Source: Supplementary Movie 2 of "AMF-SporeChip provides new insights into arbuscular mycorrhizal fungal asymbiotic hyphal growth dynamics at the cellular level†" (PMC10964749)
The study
The authors built a transparent PDMS-on-glass microfluidic device that traps spores of arbuscular mycorrhizal fungi and keeps their hyphae in a thin layer among micron-sized obstacles, so that spores and hyphae growing without a host plant can be filmed live.

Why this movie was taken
It is part of the basic description of spores of three Rhizophagus strains on the chip. It shows several spores of Rhizophagus irregularis MUCL 43194 in a microchannel filled with liquid medium without sucrose. Before loading, the mycelium was cut into small pieces of 1-5 spores, so spores can carry cut remnants of hyphae. Single panel, phase contrast, no stain or fluorescent marker; brightness reflects optical density differences, and the paper uses "phase-bright" for cellular contents. The paper does not name the channel features in this field. One frame every 20 min for 55 h; clock in hh:mm:ss. Scale bar 50 µm.

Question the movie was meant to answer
What do the spores and their attached hyphae do over time in the device, where does any change begin, and what form does any growth take?

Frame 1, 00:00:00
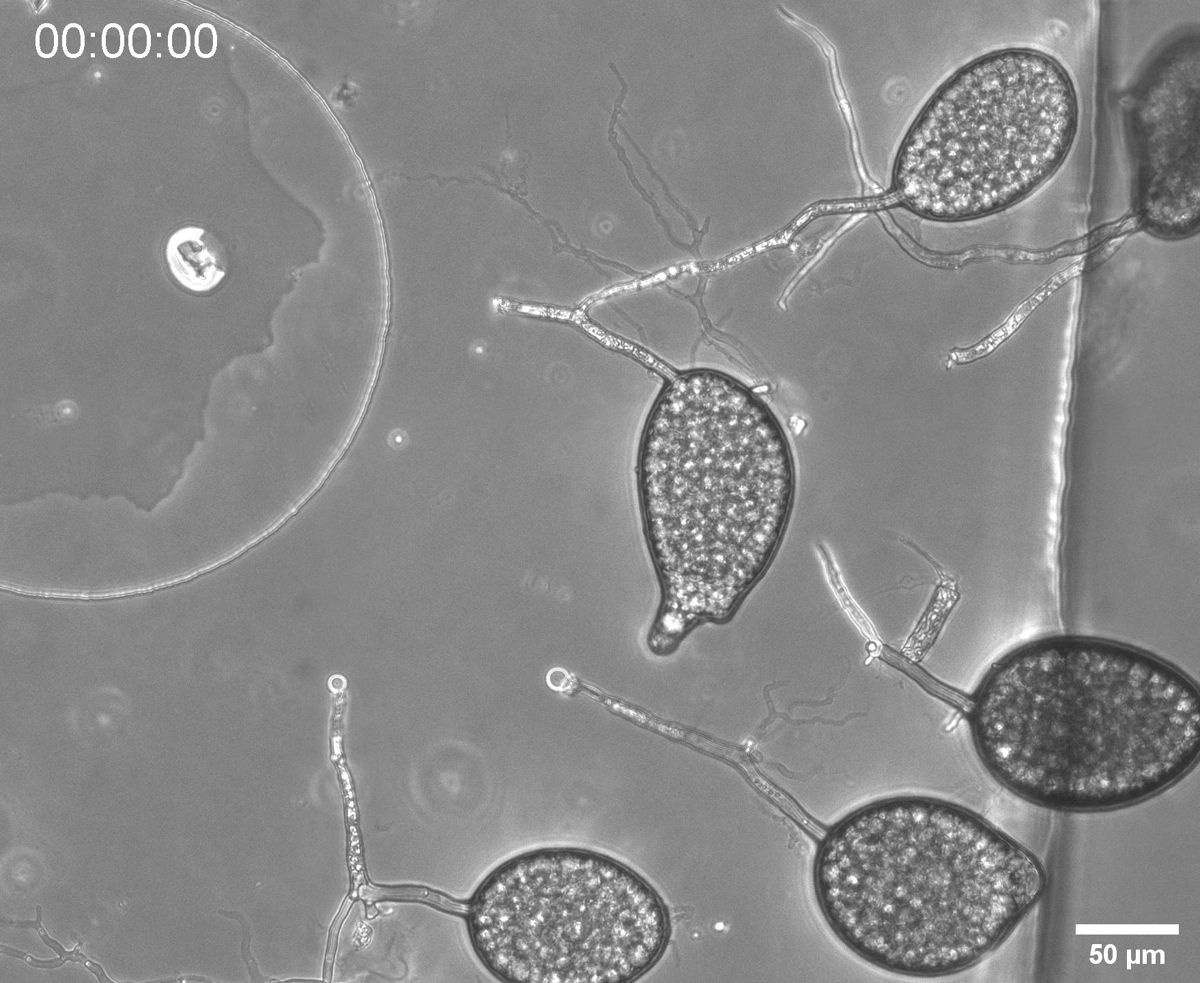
These are spores of an arbuscular mycorrhizal fungus, an obligate symbiont that completes its life cycle only inside a plant root. Each spore is one large, multinucleate cell, packed with lipid and enclosed by a thick wall. It formed at the end of a subtending hypha, part of a mycelium that is largely without cross-walls, so cytoplasm, nuclei and oil can stream through it. Without a host or sucrose, any growth must be paid for from these reserves, and R. irregularis often regrows through the old subtending hypha. The movie tests whether these cut fragments do so, and from where.

At the start the spores look well stocked: dense phase-bright globules, most likely lipid droplets, fill them inside dark, intact walls. Their hyphae are unequal. The upper and central spores share a forked hypha holding bright granular contents up to its blunt end, whereas many fine branches are pale and probably emptied. Two lower spores carry hyphae ending in a round refractile droplet, perhaps oil lost on cutting. The central spore narrows into a short, rounded protrusion opposite its hypha; a single frame cannot say whether this is an old wall feature or an emerging outgrowth. No growth can be judged yet.

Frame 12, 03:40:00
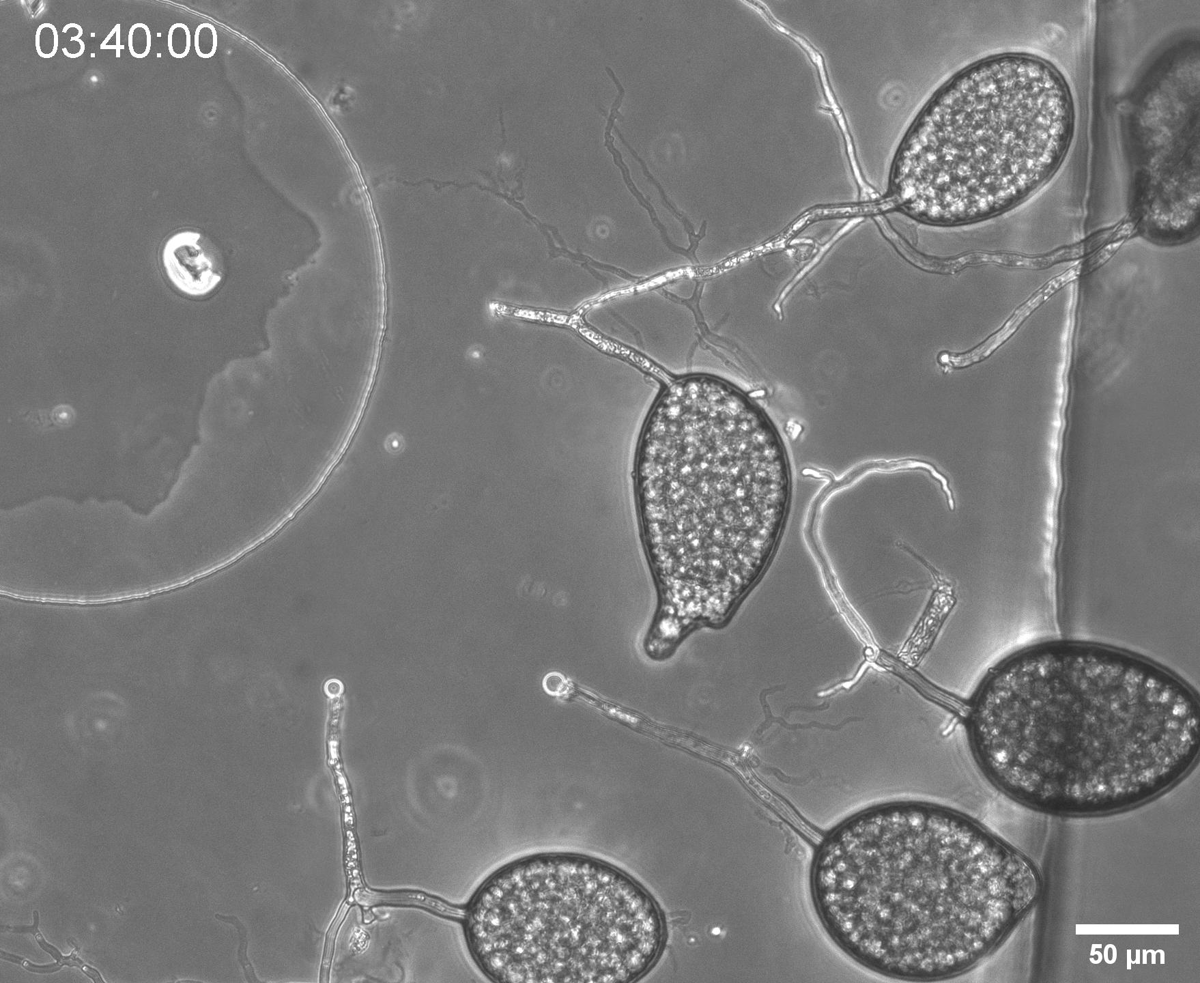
The spore at the lower channel edge is regrowing through its old subtending hypha, not through a new opening in the spore wall. Its hypha lengthens steadily by about 110 µm in 3 h 40 min, roughly 0.5 µm/min. Older stretches keep their course while the end advances and curves, as expected of tip growth, in which vesicles add membrane and wall at a turgor-driven apex. This hypha leaves the old hypha's cut end beside a round droplet, so a droplet need not mark a dead end.

A side branch appears at the bend behind the tip by about 03:00, so a second growth site has formed in established wall. At the same cut end, a short peg grows about 10 µm in the first hour or so, rests, then from 02:20 kinks and grows on. The neighbouring wide, cut stub stays inert, probably sealed off. The upper spore's hypha grows out of view.

The lower spore's droplet-ended hypha does not extend, but its contents change: the spore-side edge of its bright plug moves about 20 µm toward the cut end, probably slow discharge. The central spore's protrusion is unchanged, favouring an old wall feature. The spores look full, so this early growth probably costs little of their reserves.

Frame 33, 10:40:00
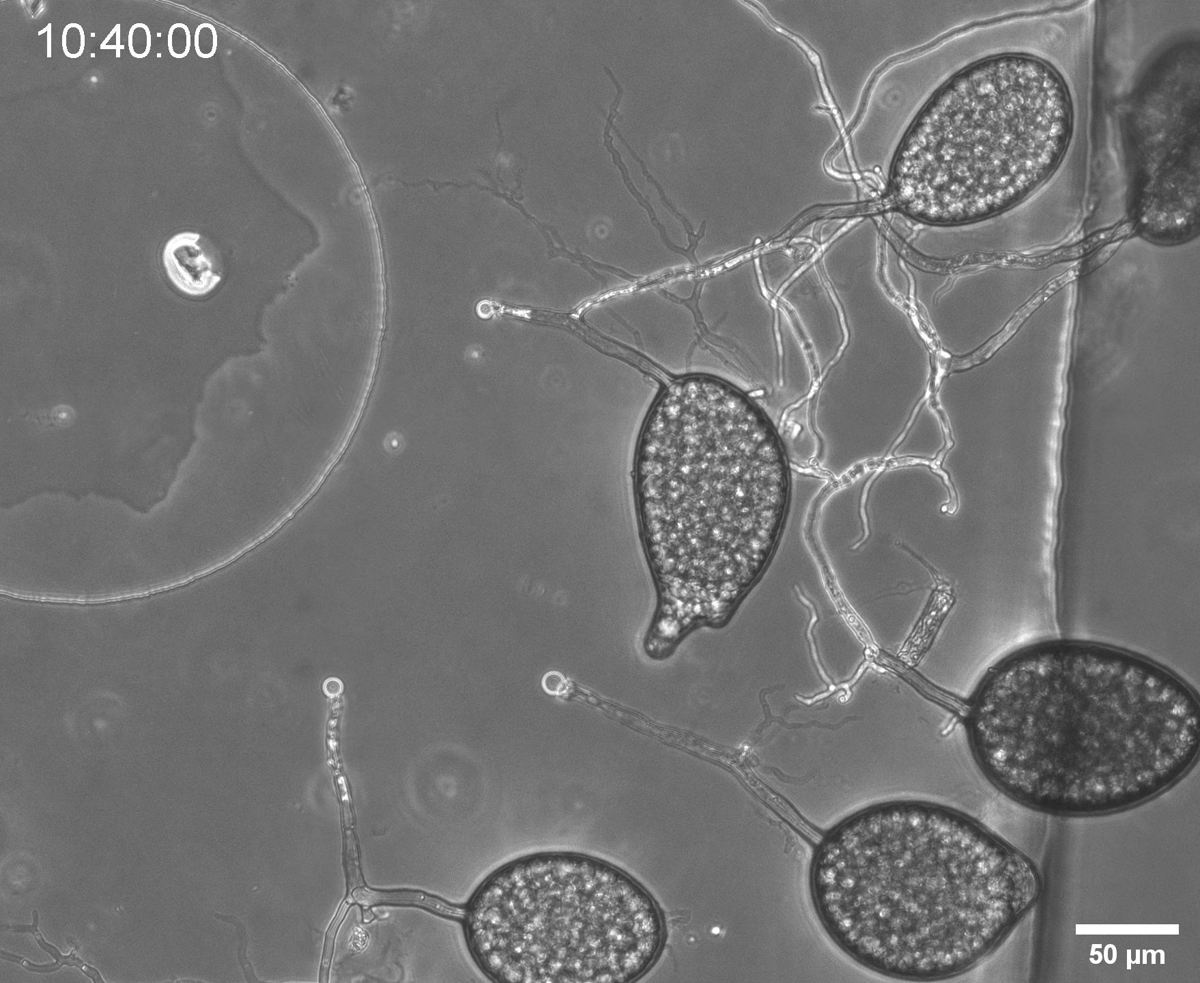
The fungus builds a branched network between neighbouring spores while other spores push contents out along their old hyphae. The lower edge spore's leading tip has nearly stopped since about 04:40, and growth has moved to side branches. By 06:00 a new hypha from its arch reaches the cut hypha of the spore beyond the edge, and by 07:00 another branch rises from that junction. Further branches reach the upper spore's hyphae; one tip stops on the shared hypha by 09:00. Another, descending at about 0.5 µm/min, crosses the older arch and continues, so contact does not always arrest growth. Hyphae of one R. irregularis strain can fuse within and between networks [PMC9938072]. Globules fill the arch at 09:00, after these links form, which fits shared flow, but fusion itself is not visible.

In three old hyphae, the spore-side edge of the bright contents travels toward the cut end. In the central spore's stalk it moves at roughly 0.2 µm/min from about 04:00, passes the fork near 09:00 and nears the wound by 10:40, where a droplet has appeared at 07:40. The lower-left spore's hypha clears likewise from about 04:30, and the lower spore's plug is gone by 08:20. This directed clearing with a new droplet is best read as discharge. The spores still look full.

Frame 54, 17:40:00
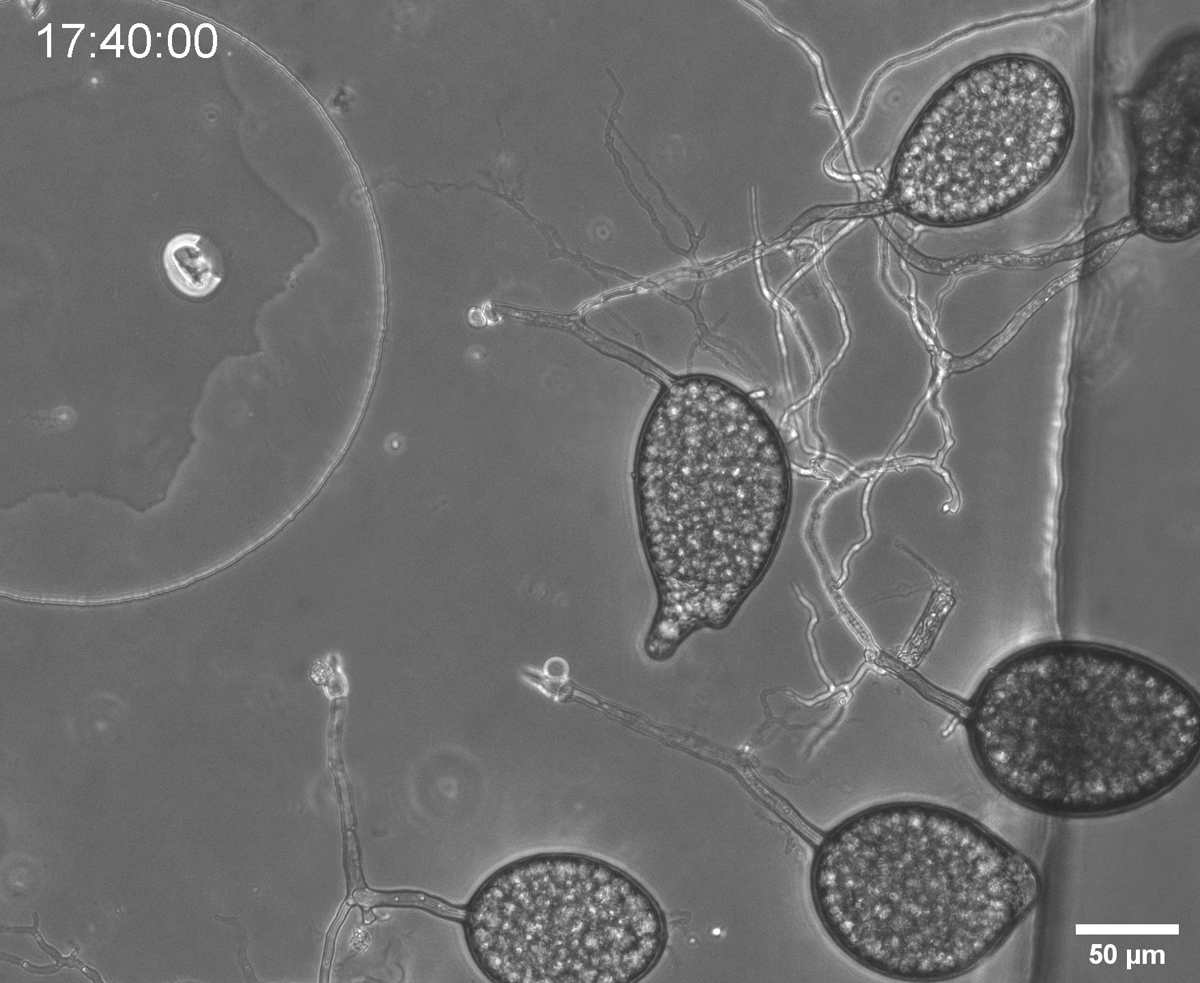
The spores finish discharging their old hyphae, and two of these cut ends then start to regrow. In the lower-left spore's hypha the clearing edge reaches the wound at about 13:20, having covered some 80 µm at roughly 0.15 µm/min. As it arrives, the terminal droplet turns into a granular clump, so the contents were probably pushed out there. Less than an hour or so later, at 14:20, a bright cup swells from the wound and becomes a tip by 17:40. The lower spore's hypha, emptied since 08:20, buds beside its intact droplet from about 13:20 and extends about 20 µm. The shared hypha's stub also empties, by about 11:20, and its arm pales from the upper spore's side toward the fork. Clearing old contents before regrowth may free a wound for a new apex, but only the order is shown.

The network meanwhile closes on itself. The descending hypha reaches the lower edge spore's older hypha by about 13:00 and goes no further; fusion and simple arrest look alike here. The tip parked on the shared hypha since about 09:00 behaves otherwise: from about 15:40 it regrows beyond it, reaching roughly 0.5 µm/min. A contact can therefore hold a tip for hours without ending its growth. The spores remain full.

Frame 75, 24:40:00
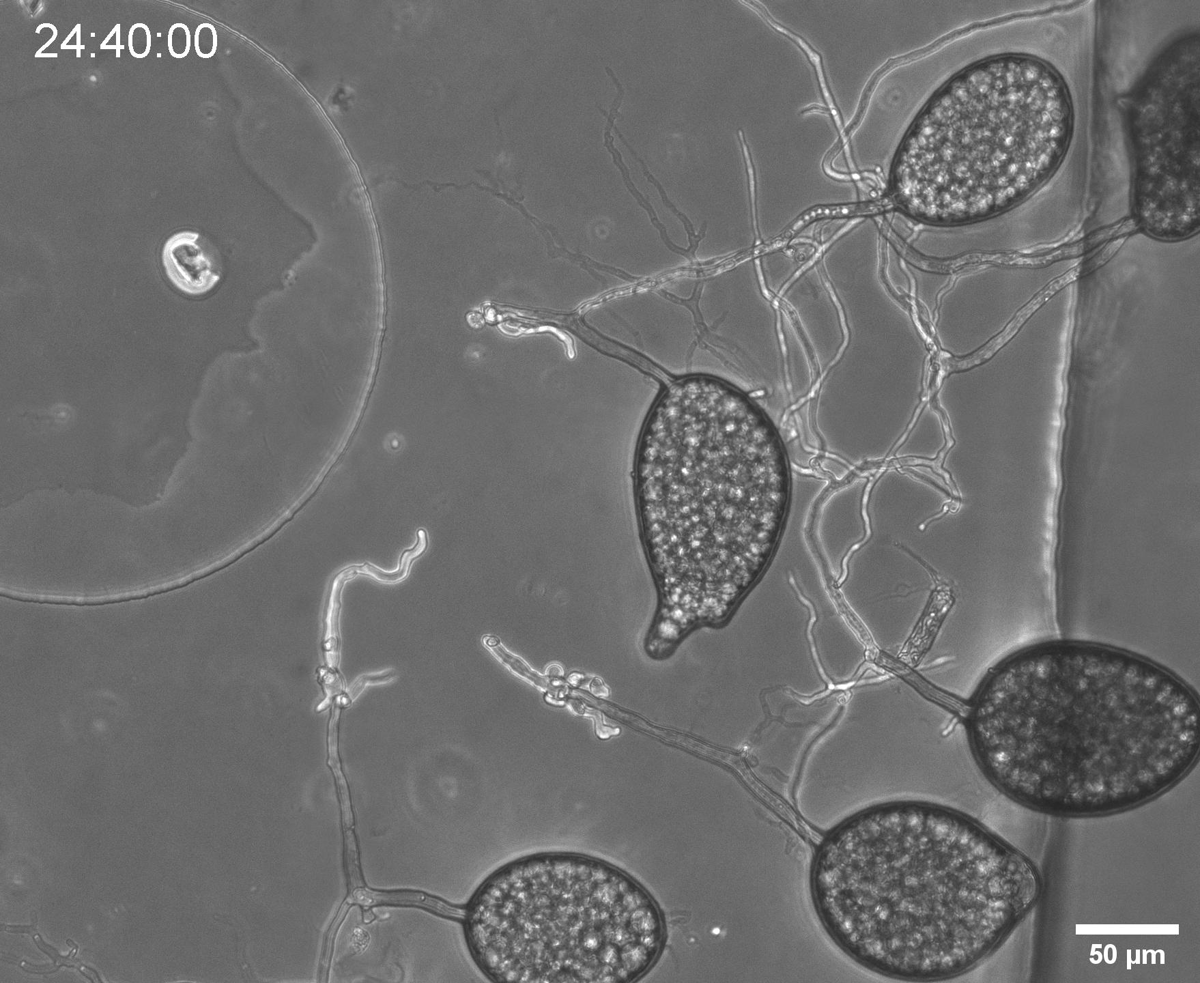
The cut ends of all three discharged hyphae are now regrowing, so wounding and discharge delayed growth there without ending it. From the lower-left spore's clump-bearing end, a new hypha grows about 100 µm in 7 h (roughly 0.25 µm/min), straight at first, then bending after 20:00 and winding; a side branch follows near the wound. The neighbouring droplet-ended hypha reaches about 40 µm in all, then stalls by about 20:20. From 19:00 short, knobbly branches appear at its wound and turn back along the old hypha, again replacing one tip with several. Cross-lines in its new stretch may be septa, which AM fungi commonly form as cytoplasm withdraws.

The shared upper hypha also sprouts backward from its droplet end at about 20:00 and grows along the emptied stub, so its pallor did not mean it was dead. Bright beads appear at its base near the upper spore at 24:00, within an hour; they are probably lipid newly entering from the spore.

Meanwhile, a branch from the edge spore's network reaches the lower spore's hypha by about 20:00, a possible anastomosis. The rapid upright hypha stalls after 18:40. Spores remain visibly full.

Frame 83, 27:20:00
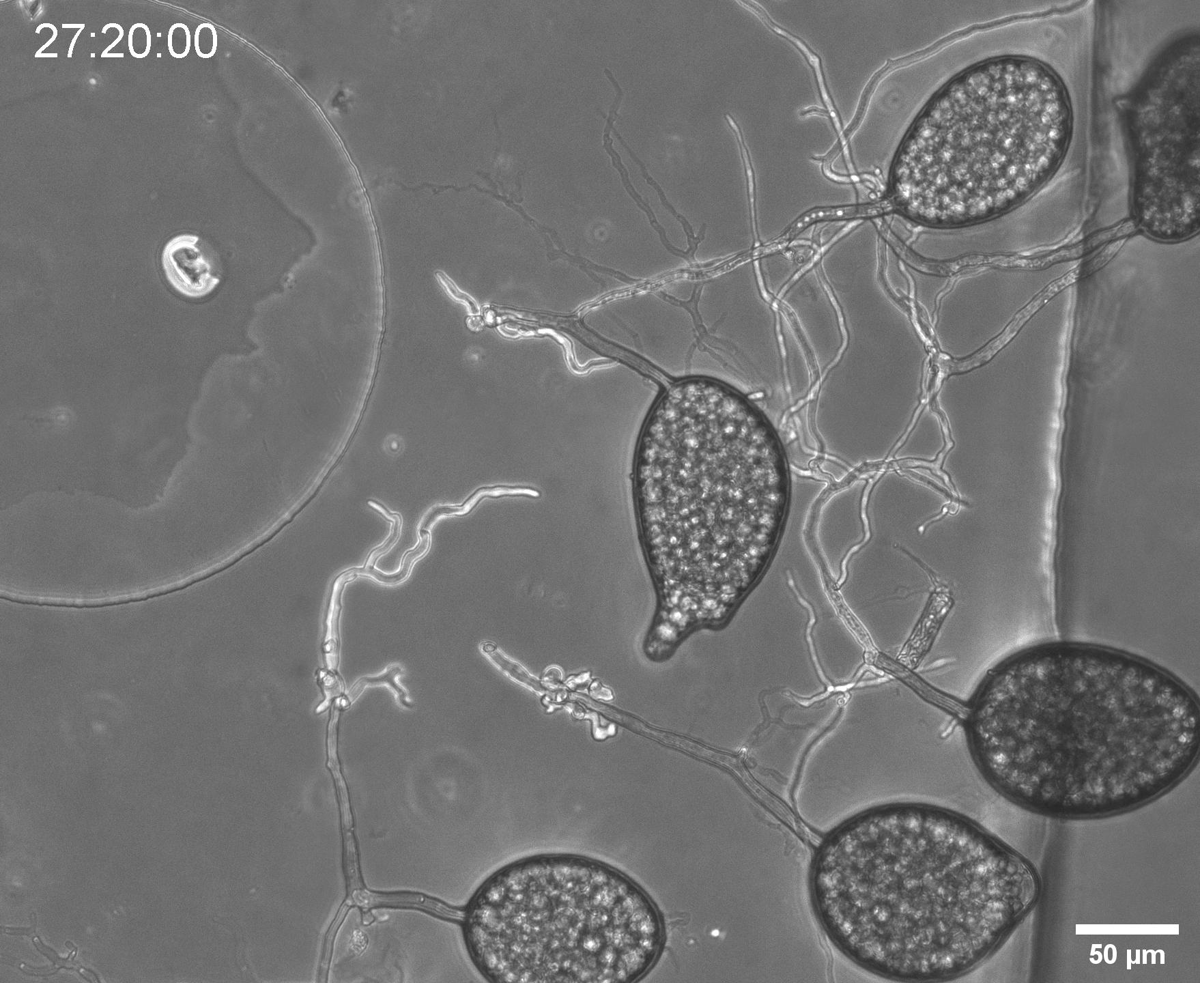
Regrowth from the cut ends now dominates, with the fungus advancing its main apices while opening new ones behind them. The lower-left spore's hypha speeds up: its wavy tip adds about 65 µm in 2 h 40 min (roughly 0.4 µm/min) and straightens as it heads toward the central spore. By 25:40 a side branch has emerged at its earlier bend, and the branch near the wound forks repeatedly. The main tip is not slowed by this branching, so supply is probably sufficient for several apices.

The shared upper hypha now grows in both directions from its wound. Its backward sprout follows the old hypha to the central spore's stalk; fusion or simple overlap cannot be told apart. From about 25:40 a second tip pushes outward past the droplets, reaching about 25 µm. The bright beads at this hypha's base thin out, consistent with lipid being moved or used.

The neighbouring knobbly branches barely extend, and the older network changes little. The spores still look full.

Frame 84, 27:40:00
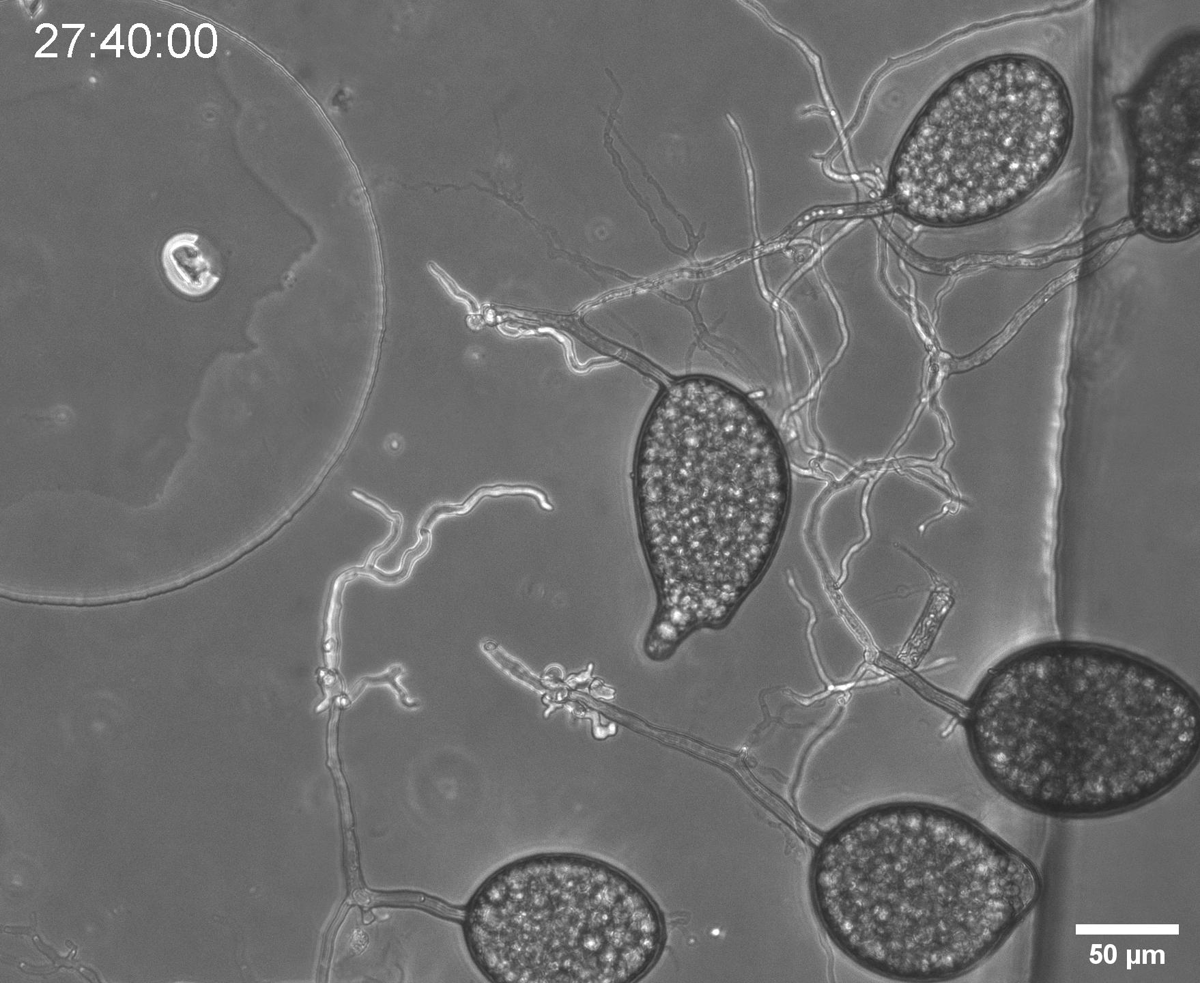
The lower-left spore's hypha keeps several apices growing at once, and its main tip has just changed direction. That tip adds about 10 µm in 20 min (roughly 0.5 µm/min) but turns sharply away from its course toward the central spore, while still about 40 µm from the spore wall and with no visible obstacle. Wall building has probably shifted to one side of the apex, as in its earlier bends, so the straight run need not have been attraction to that spore. The side branch behind it lengthens by a similar amount, supporting a supply sufficient for both.

The upper shared hypha's outward tip gains about 6 µm. Its backward sprout now seems to show as a faint band across the central spore's stalk, which would favour crossing over fusion, though overlap makes this uncertain. The knobbly branches put out a short pointed prong, so some of their apices remain active. The older network and spore contents do not visibly change.

